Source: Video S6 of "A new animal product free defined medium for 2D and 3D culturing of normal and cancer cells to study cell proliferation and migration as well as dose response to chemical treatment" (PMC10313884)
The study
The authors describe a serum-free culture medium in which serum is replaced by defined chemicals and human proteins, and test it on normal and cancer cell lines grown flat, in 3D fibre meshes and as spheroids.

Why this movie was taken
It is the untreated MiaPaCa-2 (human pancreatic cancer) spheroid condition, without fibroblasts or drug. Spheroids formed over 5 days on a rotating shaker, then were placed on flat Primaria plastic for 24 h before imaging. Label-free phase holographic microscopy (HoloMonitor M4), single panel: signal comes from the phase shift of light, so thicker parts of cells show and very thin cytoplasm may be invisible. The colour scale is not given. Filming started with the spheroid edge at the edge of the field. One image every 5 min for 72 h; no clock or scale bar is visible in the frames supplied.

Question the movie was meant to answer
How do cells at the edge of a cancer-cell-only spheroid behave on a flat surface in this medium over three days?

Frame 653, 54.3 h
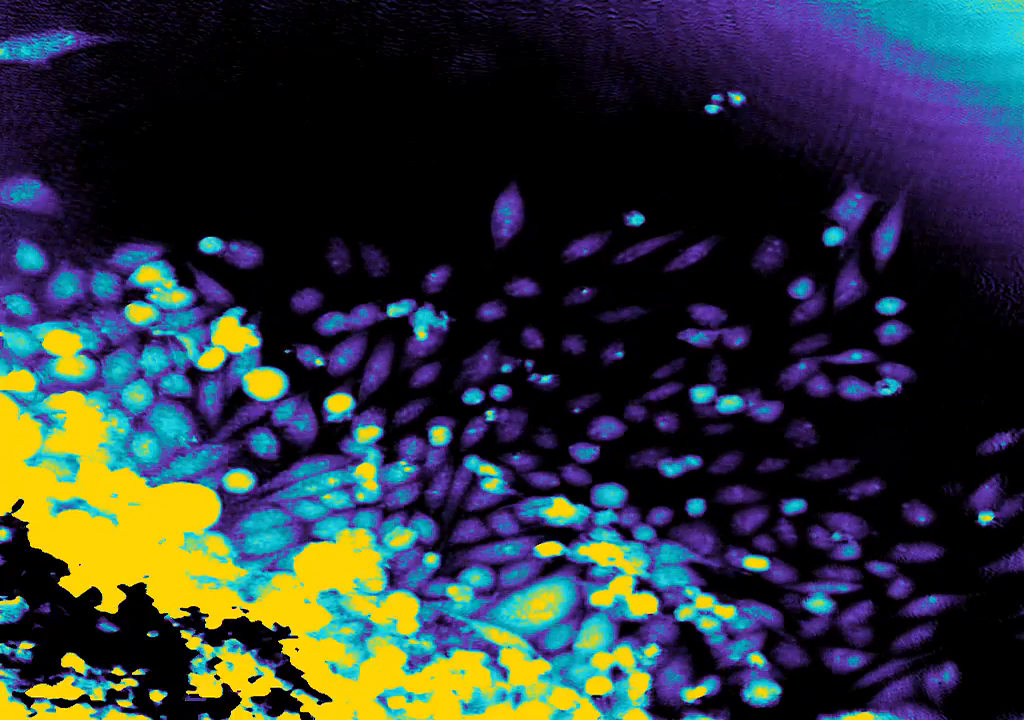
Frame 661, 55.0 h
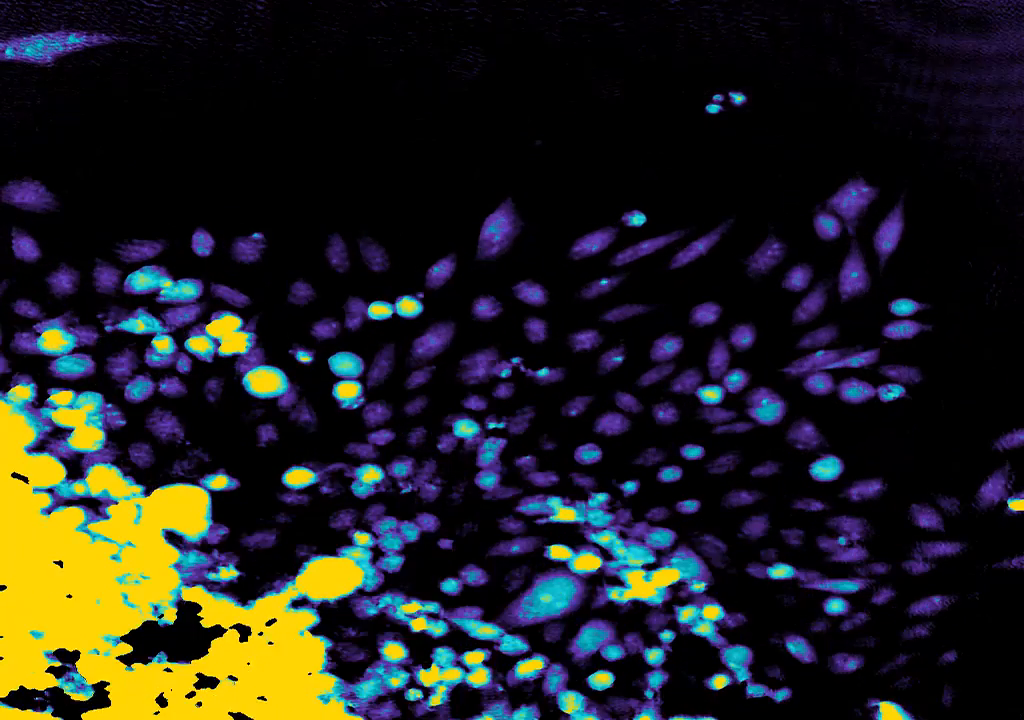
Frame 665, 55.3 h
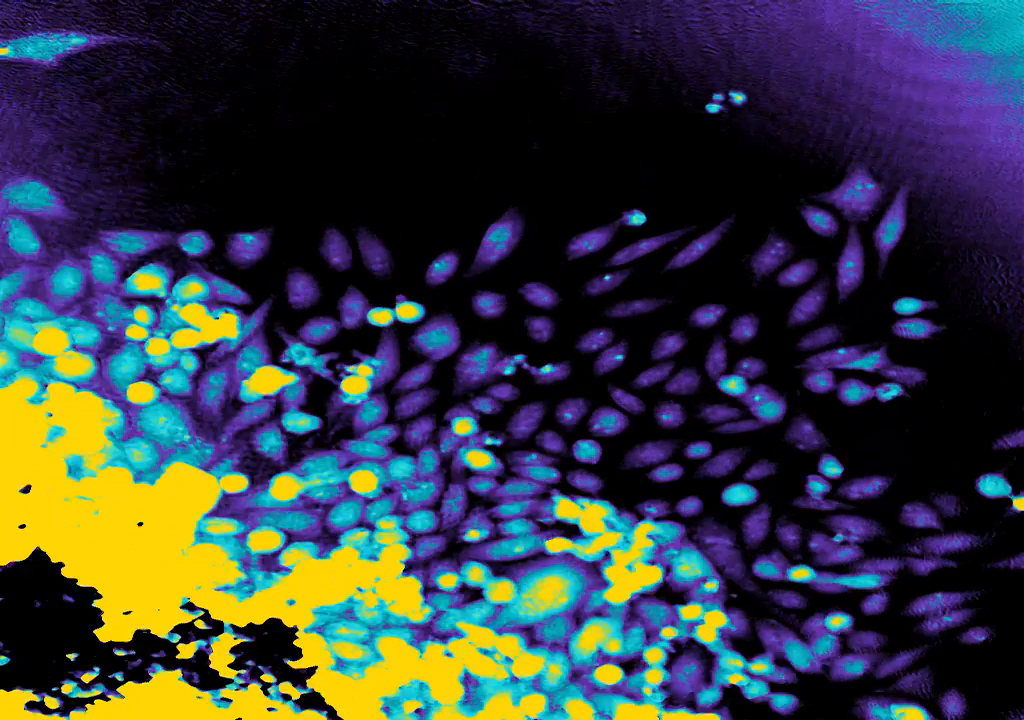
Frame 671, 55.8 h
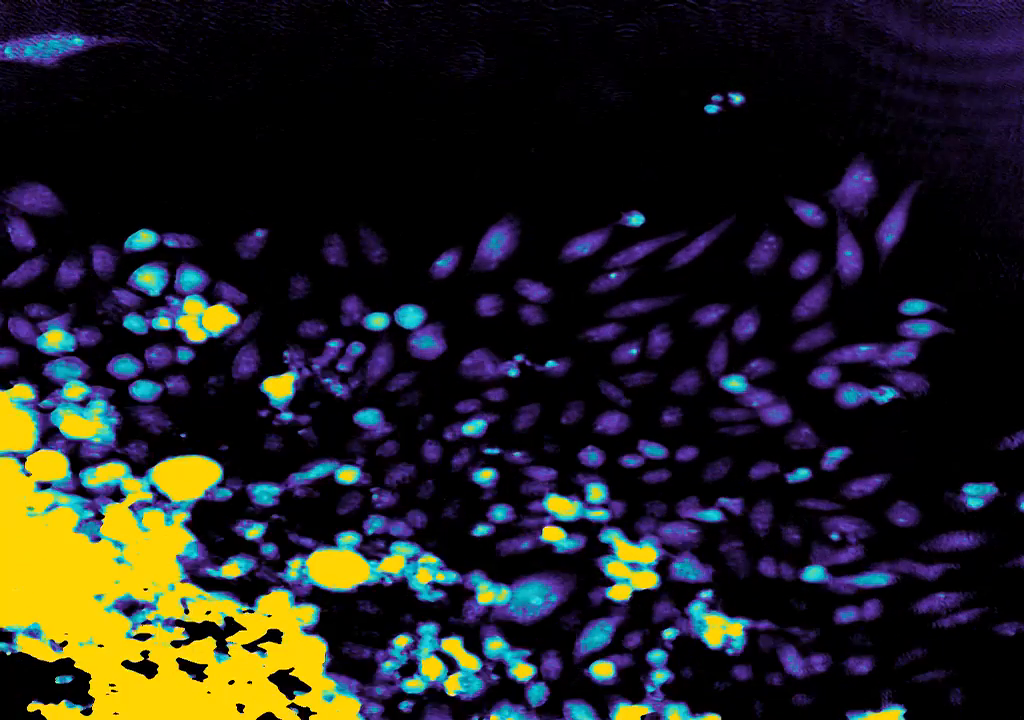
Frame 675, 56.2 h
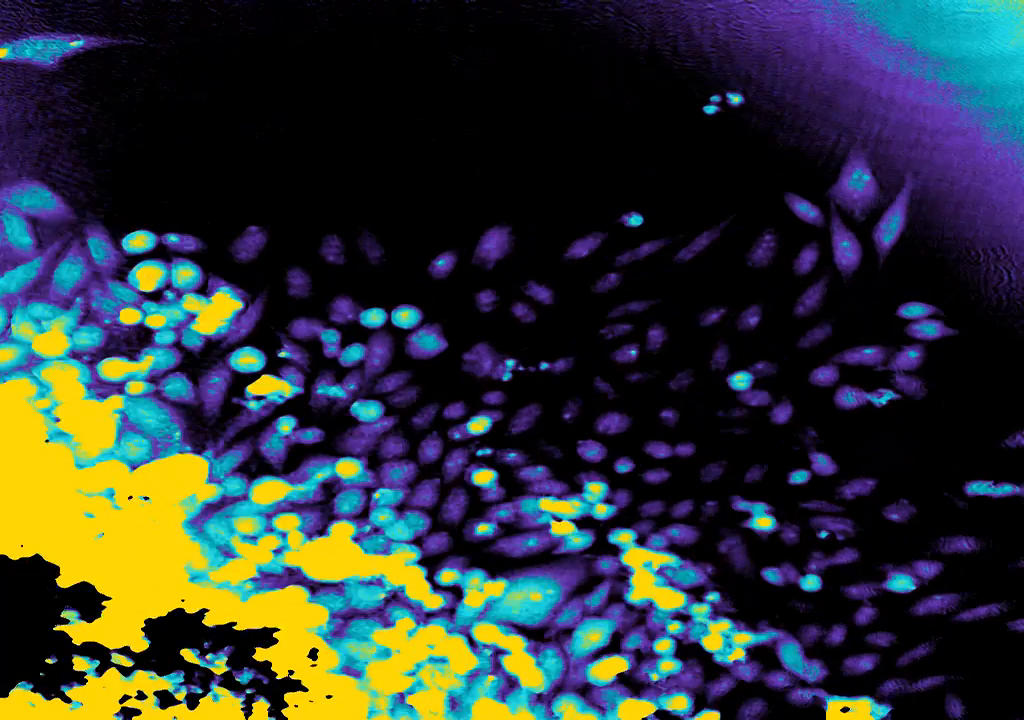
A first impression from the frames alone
A giant spread cell crosses the crowded outgrowth persistently while small neighbours mostly hold position. Seen: one very large spread cell lies among rounded cells near the spheroid at 54.3 h. It passes the rounded cluster between 58.5 and 62.2 h and leaves at the outer flank by 71-72 h with a long tail, having crossed nearly half the field width in about 18 h. It kept one general direction and did not visibly round to divide. Most smaller cells along its path did not travel with it. Established: unusually large, polyploid cancer cells have been described in other cultures. Inference: large traction area or strong rear-front polarity may let it move under or between neighbours. Its ploidy and whether it is one cell are unknown.

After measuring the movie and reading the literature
A giant cancer cell overtakes its small neighbours
In an untreated culture of pancreatic cancer cells growing out of a cell ball, one of three very large cells followed pushed outward through the crowd and covered about half the picture in some 17-19 hours, pausing and once backing up, while the cells around it showed little shared outward movement.

Cells leaving a MiaPaCa-2 spheroid form a dense carpet of small spindle or oval cells, with rounded cells lying on it. Within it one cell stands out. Its body covers roughly fifteen times the area of its small neighbours at the display threshold, with a phase-dense centre, nucleolus-like spots, vacuole-like holes, a thin front extension and a tail that stretches and retracts. It reads as one cell, but no membrane or nuclear label exists to prove that, and its ploidy is untested.

The first reader was right that it crosses the outgrowth. From 54.3 to 71 h it gains 471 px of a 1024 px field, about 28 px/h; seen from 51.7 h the gain is 553 px. This is not stage drift: debris holds its place. Nor is the crowd flowing with it: block matching sums to about 50 px outward while the giant moves 460 px, and recovers an imposed shift exactly. Tracked neighbours moved a median 17 px in 2 h against 45 px for the giant.

Some measurements cut the other way. The giant beat nine-tenths of its neighbours in 89% of 2-h windows but only 58% of 1-h and 67% of 4-h windows, and the fastest neighbours matched it. The small-cell tracker lost synthetic fast cells, so I lean on the flow measure and on images where neighbours stay near their places. 'Persistent' is only partly right: it stalled for over two hours near 55-57 h, slid backward for about two hours near 65-66 h, then ran outward at 46 px/h. For about two hours it was hidden beneath rounded cells that gathered over it and stayed behind; identity across that gap is inferred.

Size is a poor explanation by itself. Of three very large cells followed by eye in this movie, one crossed; one drifted back towards the spheroid and one stayed in place. In the fibroblast co-culture one large cell moved outward, but over bare plastic, and may be a fibroblast; one in JIMT-1 stayed put. Traction and polarity as causes are untested.

The source paper gives bulk closure rates and collective expansion and, in the text and figures I read, nothing on this cell. The nearest paper opened shows that polyploid giant breast cancer cells are slower at short lags yet more persistent and out-distance ordinary cells; another shows giant cells entering wounds, with some stationary. What remains new is small: one drug-free, label-free pancreatic example moving inside a crowd.

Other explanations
1. Stage drift or collective flow carrying it: rejected (<3%). Debris fixed; surround flow 50 v 460 px.
2. A cell group or cells exchanging places: about 5%; one outline is followed after frame 727. A different large cell emerging from under the cluster at frames 699-723: about 10%; hidden about 2 h, and none was seen left behind when the cluster loosened.
3. Non-tumour cell (fibroblast contamination): about 7%. Spindle shape and tail fit; this is a cancer-cell-only spheroid; no marker excludes it.
4. Small cells equally fast but untracked: about 15% as a full explanation. For: fragmentary tracking, overlapping fastest neighbours. Against: in frames 737-769 and 807-839 the neighbours visible by eye stay near their places as the giant passes.
5. Display artefact: brightness jumps change apparent area, not position over 500 px. Rejected.
6. Guidance by free space or an outward gradient rather than size: not excluded, not tested.

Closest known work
Nearest: PMC6085392 (opened, passages; Xuan et al. 2018): polyploid giant MDA-MB-231 cells on collagen tracked 12 h; slower at short lags, about 35% more persistent, larger net distance at lags of 150 min or more. Same: giant cancer cells out-distance ordinary ones, with slow phases. Different: breast line, random migration of seeded cells, nuclear stain, 50+ cells; not a crowded spheroid outgrowth. Also here the giant is not slower at 1 h (41 v 12 px median), which differs from their short-lag result, subject to the tracker bias.
PMC13455339 (opened, passages): giant cells of breast and ovarian lines, most moving directionally into a scratch wound and a subset stationary. Same: mixed behaviour. Different: paclitaxel setting, open wound. It cites a 2020 PNAS paper on vimentin and persistence that I did not open.
PMC12374962, PMC10576317 (abstracts only): paxillin or vimentin and daughters of induced giant cells.
Searches on giant MiaPaCa-2 cells, spontaneous pancreatic giant cells and large cells crossing crowded sheets gave no match.
Left as new: one drug-free pancreatic example, inside a crowded outgrowth.

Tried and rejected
- Automatic outline of the giant: merged with bright neighbours in much of the track, so hand keyframes were used.
- First debris check used a wrong box and found nothing; redone.
- First neighbour-statistics run returned no output; rerun.
- Small-cell tracker failed to hold synthetic fast movers: its speeds are biased low; backed by block matching with a shift control.
- 6-h neighbour comparison rests on only 11 windows from neighbours and 3 of the giant: not used.
- Not done: small-cell directness; a systematic count and comparison of all large cells; displaced-then-returned test on neighbours.
- Whether the flat cell of frames 441-585 is the later giant: unresolved, hidden around frames 591-620. If it is the same cell, it first went inward, and the count becomes 1 of 2.
- No scale in micrometres, so distances stay in pixels.

